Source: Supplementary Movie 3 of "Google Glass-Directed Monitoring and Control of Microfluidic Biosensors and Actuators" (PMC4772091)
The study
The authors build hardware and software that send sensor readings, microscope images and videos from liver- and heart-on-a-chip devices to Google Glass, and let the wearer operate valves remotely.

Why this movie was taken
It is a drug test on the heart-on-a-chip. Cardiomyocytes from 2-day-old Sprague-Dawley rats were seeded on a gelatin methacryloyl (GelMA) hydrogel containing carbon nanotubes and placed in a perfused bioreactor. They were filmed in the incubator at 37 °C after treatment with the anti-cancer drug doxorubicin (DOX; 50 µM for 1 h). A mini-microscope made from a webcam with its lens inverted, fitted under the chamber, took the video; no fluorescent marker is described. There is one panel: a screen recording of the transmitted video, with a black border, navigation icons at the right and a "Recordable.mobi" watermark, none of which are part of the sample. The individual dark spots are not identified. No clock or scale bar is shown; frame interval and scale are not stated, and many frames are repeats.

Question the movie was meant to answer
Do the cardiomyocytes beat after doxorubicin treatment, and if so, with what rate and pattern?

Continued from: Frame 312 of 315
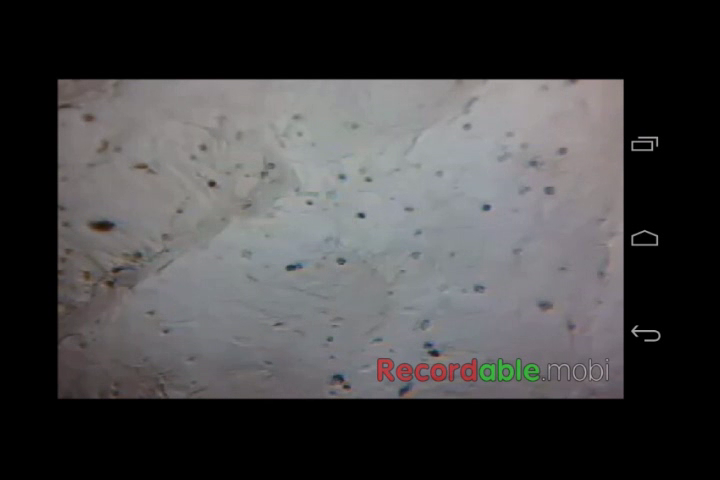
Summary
The cardiomyocytes couple membrane excitation to calcium release; their sarcomeres then shorten, pull on the soft gel, and relax as calcium is cleared. Only frame numbers are available, so events cannot be placed in seconds. From frames 1 to 87 the sheet was quiet. At frame 88 it deformed unevenly: markers beside the oblique border moved away from the smoother area, the border line faded and the large dark body barely moved. It recoiled in steps at frames 115 and 120, to about a quarter of the displacement, deformed again to a little under half at frame 124, and was close to rest by frame 135. After a long quiet, a second full deformation of similar size and pattern came at frame 223. It relaxed from the border outward, with the border cluster nearly halfway back at frame 231, the whole layer about halfway at 235 and close to rest at 247. By frame 300 the arrangement of frame 60 was restored, and it stayed quiet to frame 312. Excitation and calcium were not measured, so their role is inferred from known physiology.

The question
Partly. The cardiomyocytes probably still beat after doxorubicin: two large contractions and one smaller one were caught, each followed by recoil, with spots moving unevenly along the same path out and back. Whole-chip drift or image refresh explains this poorly, though refocus or disturbance of the gel could contribute. Beating looks infrequent and unevenly spaced, with a small event soon after the first and long quiet stretches elsewhere. The stream updates in steps, so brief beats may be missing and no reliable rate can be given. In another neonatal rat heart-on-a-chip, an hour of doxorubicin at lower doses cut the rate from about 124 to 29–57 beats per minute and made it arrhythmic (PMC6189730), which is compatible with this picture. The paper's two other cardiomyocyte movies do not settle the cause. At 23 °C, the layer deforms repeatedly in a short clip 10 minutes out of the incubator, and shows no comparable movement at 30 minutes. Neither is an untreated record at 37 °C, so the movie cannot show that doxorubicin changed the beating.

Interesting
First, markers along the oblique border move more than twice as far, on average, as those elsewhere, while the large dark body nearby barely moves. Active myocytes may be localised, or this edge may be more compliant. Confidence is moderate for uneven motion, low for its cause. Calcium imaging with traction-force mapping and a gel stiffness map would separate these.

Second, the border recoils before the smoother area in the second contraction, and perhaps in the first. An activation or relaxation sequence across the sheet could produce this, as could a springier edge or uneven image updating. Confidence is low. High-speed voltage or calcium mapping, with pacing from different sites, would show whether recoil follows the activation route.

Third, the small deformation at frame 124 arrives before the first contraction has fully relaxed. It could be a premature, weak beat from disturbed calcium handling, or one phase of a larger beat caught by a sparse stream. Confidence is moderate that the layer moved, low for the cause. Continuous high-speed calcium and motion recording, before and after the drug, would show whether such early beats appear and whether the long pauses are real.

